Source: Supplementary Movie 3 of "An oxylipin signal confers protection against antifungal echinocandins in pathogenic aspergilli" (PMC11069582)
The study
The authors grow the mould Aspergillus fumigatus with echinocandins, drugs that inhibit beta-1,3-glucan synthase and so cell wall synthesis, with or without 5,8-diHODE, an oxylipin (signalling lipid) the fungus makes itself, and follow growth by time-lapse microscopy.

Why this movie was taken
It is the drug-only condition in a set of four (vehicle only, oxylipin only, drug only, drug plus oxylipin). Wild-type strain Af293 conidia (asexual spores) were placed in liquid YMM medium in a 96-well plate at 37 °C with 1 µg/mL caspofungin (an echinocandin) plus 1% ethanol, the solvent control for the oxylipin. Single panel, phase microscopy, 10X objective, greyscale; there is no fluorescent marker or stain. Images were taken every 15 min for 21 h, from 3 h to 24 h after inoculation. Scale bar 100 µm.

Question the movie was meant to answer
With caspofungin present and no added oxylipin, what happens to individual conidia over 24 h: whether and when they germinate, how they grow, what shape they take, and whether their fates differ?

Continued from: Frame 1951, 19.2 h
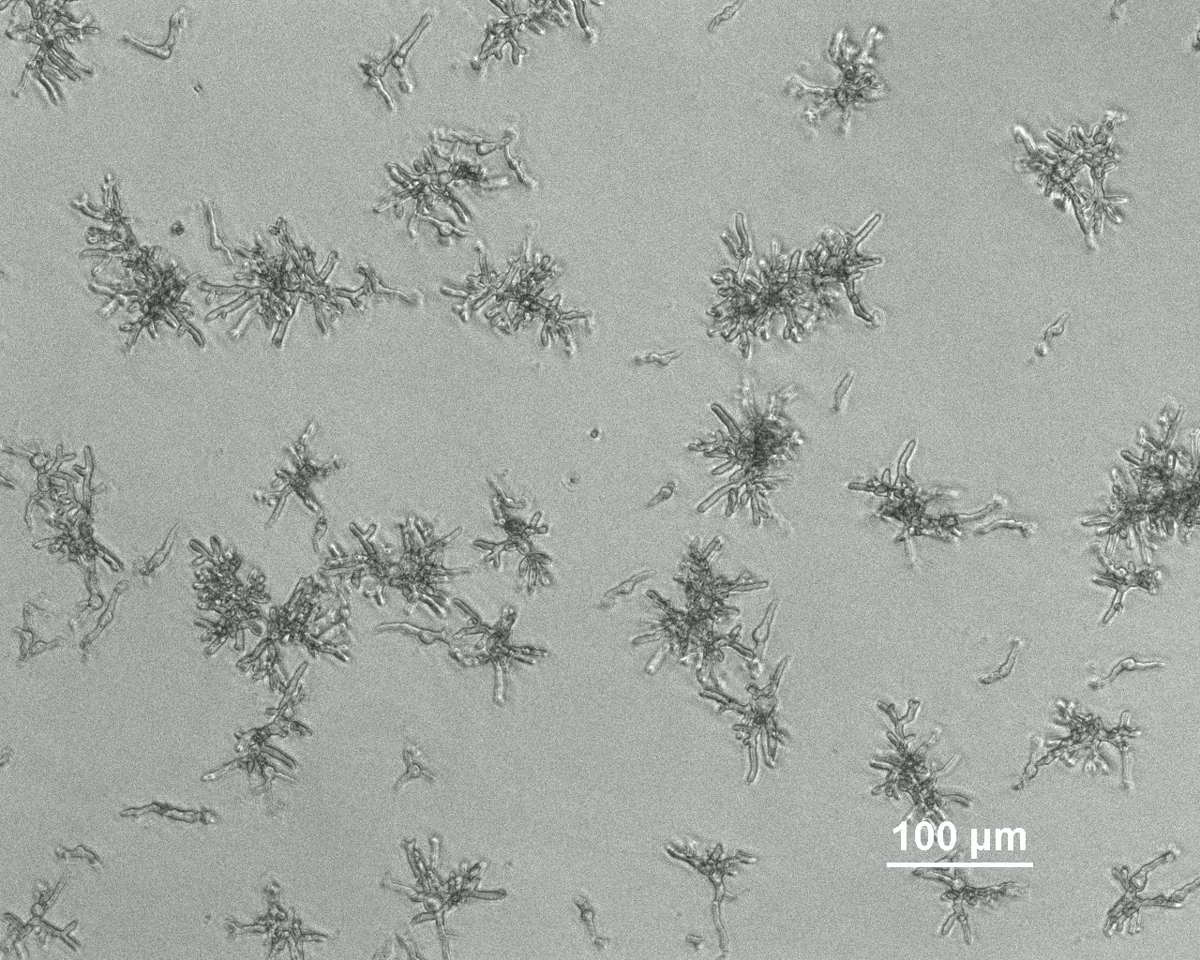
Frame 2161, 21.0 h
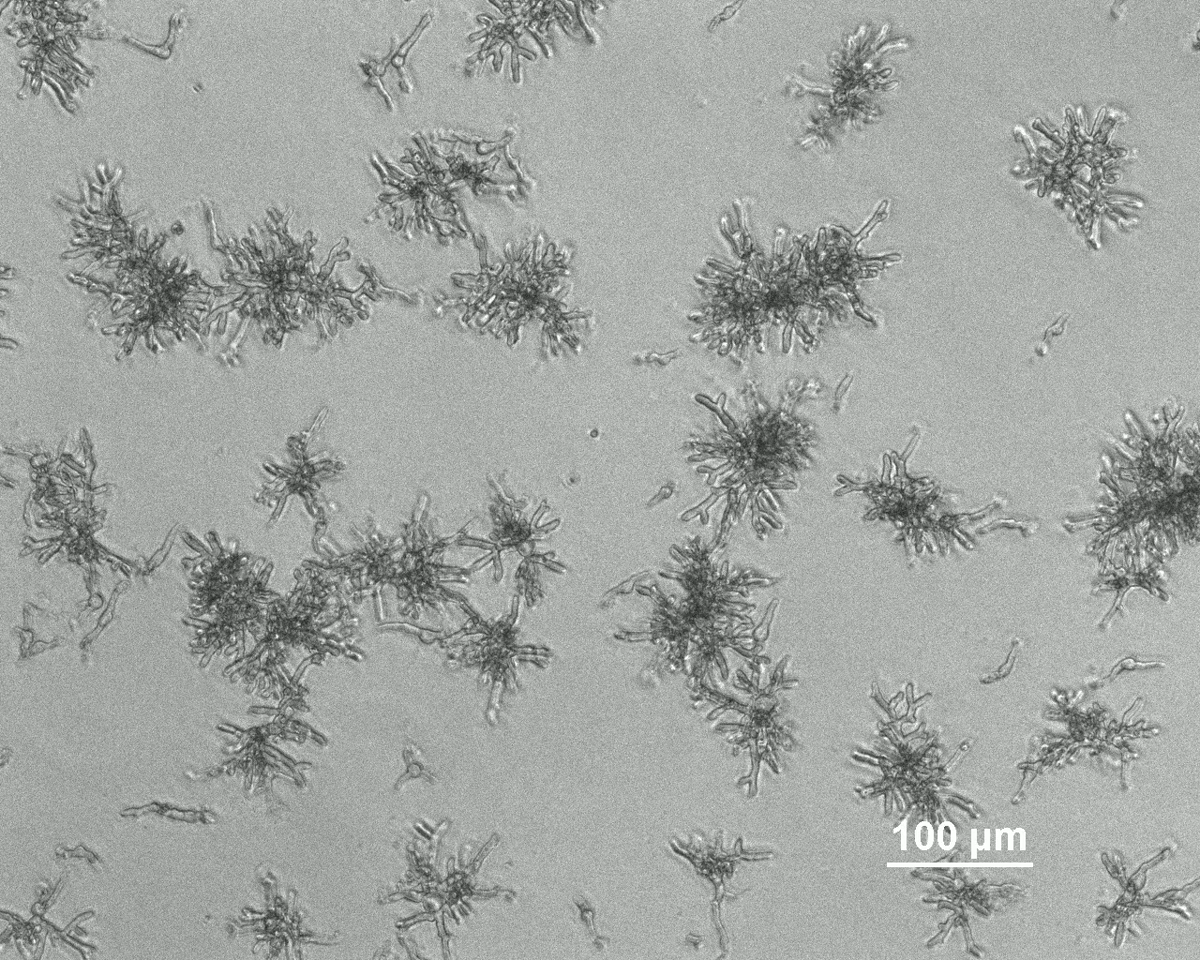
The surviving microcolonies now add apices partly by splitting living tips, not only by branching behind them. In the central rosette, a blunt, stout branch becomes a Y by about 20.1 h, and others fork at its lower edge, so here a single growth zone probably divides without the tip lysing first. That supports the loss-of-apical-dominance explanation alongside stalling.

Tip loss still occurs. On the elongated germling to the right of this rosette, a long, sharply outlined branch extends to 20.0 h, then by 20.25 h its outer part is pale with hazy material at the tip, while the stub below a sharp border stays dark. The loss is sudden, the pale part does not recover, and short branches grow beside it. This most likely is lysis of one compartment behind which a sealed septum protects the rest, followed by regrowth from the intact part.

The rosettes still expand slowly, the central one from about 75 to 90 µm wide, and it reaches the colony below; fusion cannot be judged. The emptied germlings and the round spores remain unchanged, so their arrest looks lasting.

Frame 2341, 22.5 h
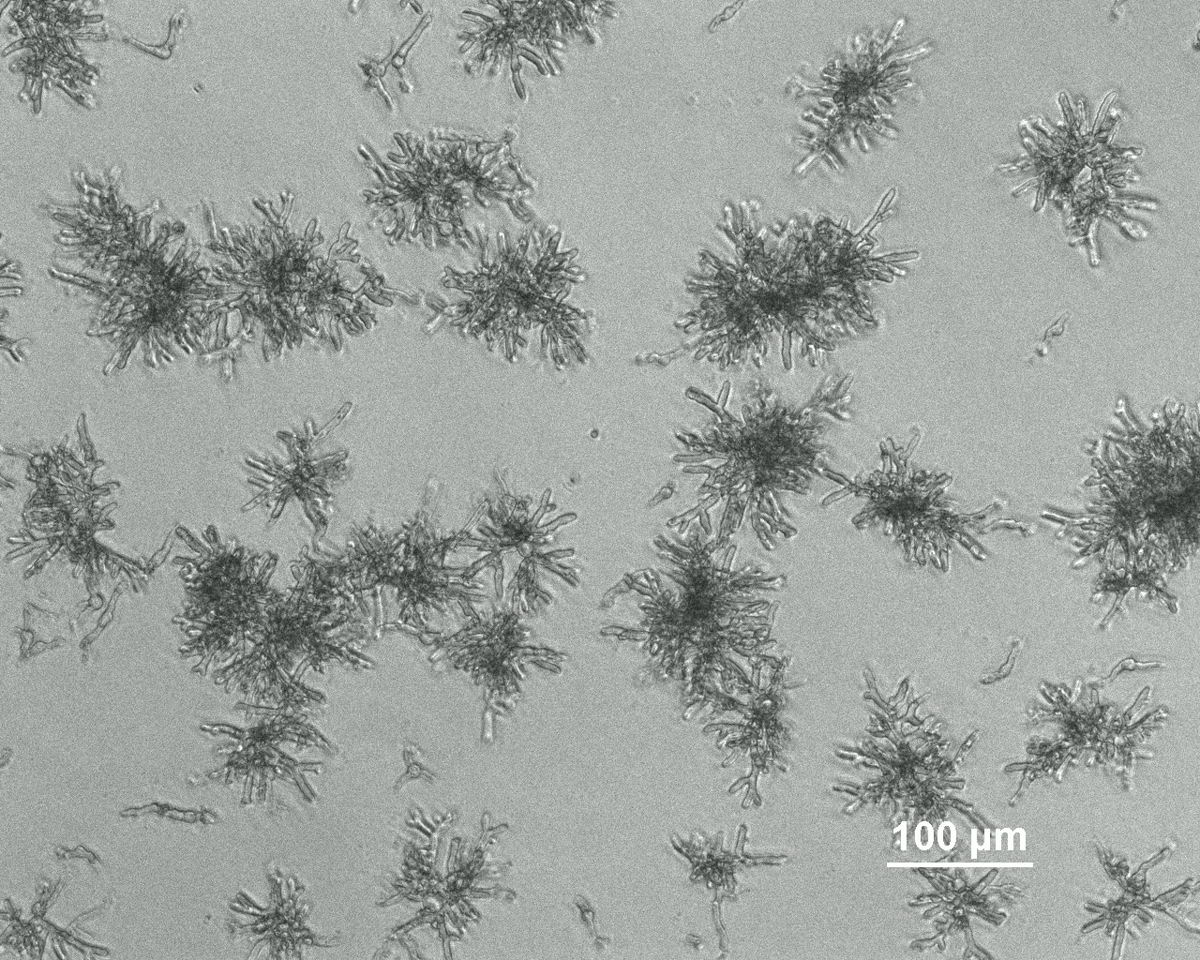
The surviving microcolonies are growing outward at many edge tips while still adding branches, so tip extension continues without any one hypha becoming dominant. The isolated rosette near the upper right, built by two neighbouring germlings that grew together, widens from about 90 to 105-110 µm, and several peripheral tips advance roughly 10-20 µm in 1.5 h. Enough polymer is evidently reaching these tips to keep them extending, probably chitin plus residual glucan.

The central rosette shows two apices sharing one branch: on its upper-left Y, the younger arm roughly doubles to about 20 µm while the older tip gains less than 10 µm. Secretion therefore seems to be divided between them, with the newer apex taking the larger share. On the rosette's opposite flank, sharp branches appear by 21.8-22.5 h where material had looked hazy and pale. This could be regrowth from intact compartments beside damaged ones, or hyphae growing into focus.

Its neighbour's arm now reaches it; overlap does not show fusion. The emptied germlings and the round spores remain unchanged, so no late rescue is visible.

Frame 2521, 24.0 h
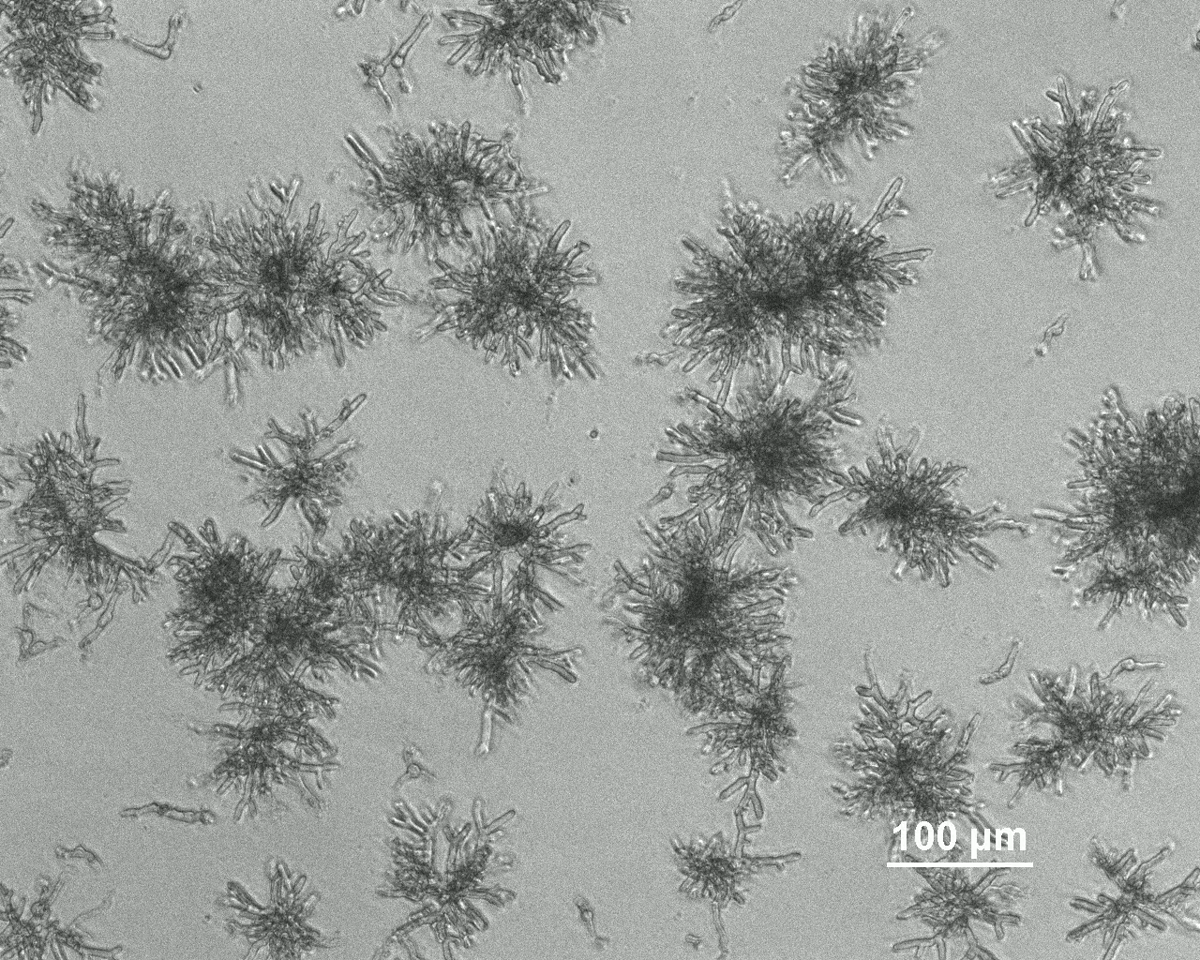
The surviving microcolonies are still growing at 24 h, so 1 µg/mL caspofungin restricts and reshapes these germlings without stopping them. The isolated upper-right rosette widens from about 105-110 to 120 µm, and its lowest tip broadens and forks from about 23.2 h, another sign that living apices split. Most tips gain only about 10-15 µm in 1.5 h, probably because wall material is shared among many apices and little glucan reaches each.

Growth is not free of loss. On the central rosette's upper-left Y, the older arm turns pale by 23.25 h up to a sharp border just beyond the fork, while the base and the younger arm stay intact. On the rosette to the right, an upper branch also fades to a pale outline by about 23.2-23.5 h while neighbours keep growing. Both fit lysis of one compartment walled off by a septum. Branches from the large colony above reach the central rosette by about 23.5 h; fusion is unresolved.

The germlings that emptied earlier remain unchanged to the end. Germination was thus common, but fates split between compact growing rosettes and empty germlings that never resumed growth.

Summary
*Aspergillus* conidia leave dormancy, swell, then build wall at a polarised tip, where vesicles deliver glucan synthase, the target of caspofungin. Here round conidia (3 h) probably swelled by about 5.8 h, began elongating at about 7.1-7.6 h, and mostly carried short, broad germ tubes by 8.5 h. Second tubes appeared from about 9.4 h, so polarity and early extension survived the drug, though germlings were about half as long as vehicle germlings at 10 h. From about 10.25 h many germlings suddenly lost their contents within 15 min, often leaving material at a tip, most likely tip lysis; this peaked at 12-13.5 h and became rare after 14 h. Those that emptied wholly never grew again. Others lost single arms but sprouted from dark, intact parts, and from about 12.2 h survivors turned to many stubby branches, becoming dense rosettes that met neighbours by 21-24 h. Intact compartments probably restart growth behind sealed septa, using chitin and residual glucan; later, some living tips also fork.

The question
Most conidia germinated, visibly from about 7.1-7.6 h and with staggered timing; a few stayed round. Growth then took the form of compact, hyperbranched rosettes without dominant leading hyphae (16.8-24.0 h), still expanding at the end. Fates clearly differed, and lysis separates them: about a dozen isolated inert germlings still visible at 24 h had each emptied between 10.25 and 13 h, whereas slow germlings that kept their contents could branch as late as 19 h. The vehicle movie shows long hyphae filling most of the field by 16.8 h and no such emptying, so both the rosettes and the bursting belong to the caspofungin condition. Death is very likely for emptied germlings but is not proven without a viability marker.

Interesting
First, bursting came mainly in one wave, soon after tubes formed, and was rare once hyperbranching was established. The later walls may be stronger, perhaps through extra chitin, which echinocandins are known to induce (PMC4576100). In the drug-plus-oxylipin movie such sudden emptying is almost absent from 10 to 15 h, so the oxylipin may act mainly by preventing lysis. Confidence is high for the wave, moderate for the oxylipin comparison, which is one field each; count lysis in replicate wells and stain chitin before and after 14 h.

Second, early events emptied whole small germlings, while later ones often stopped at a sharp border: one germling lost an arm at 12.0 h and the rest at 13.0 h, another sprouted from its spore body from about 12.75 h after both arms had paled. Survival may therefore depend on having a septum before the first tip fails, as mutants without septa lose viability under echinocandins (PMC8376064). Confidence in the emptying is high, in septa moderate; image cytoplasmic GFP with a septum marker and test whether septation before lysis predicts survival.

Third, blunt living tips fork (about 20.1 h; again from 23.2 h), so some branching probably comes from a dividing growth zone, without tip death. Confidence is moderate at 10X; follow tagged polarisome or vesicle markers at high magnification to see whether one apical cluster splits or a new one forms behind.

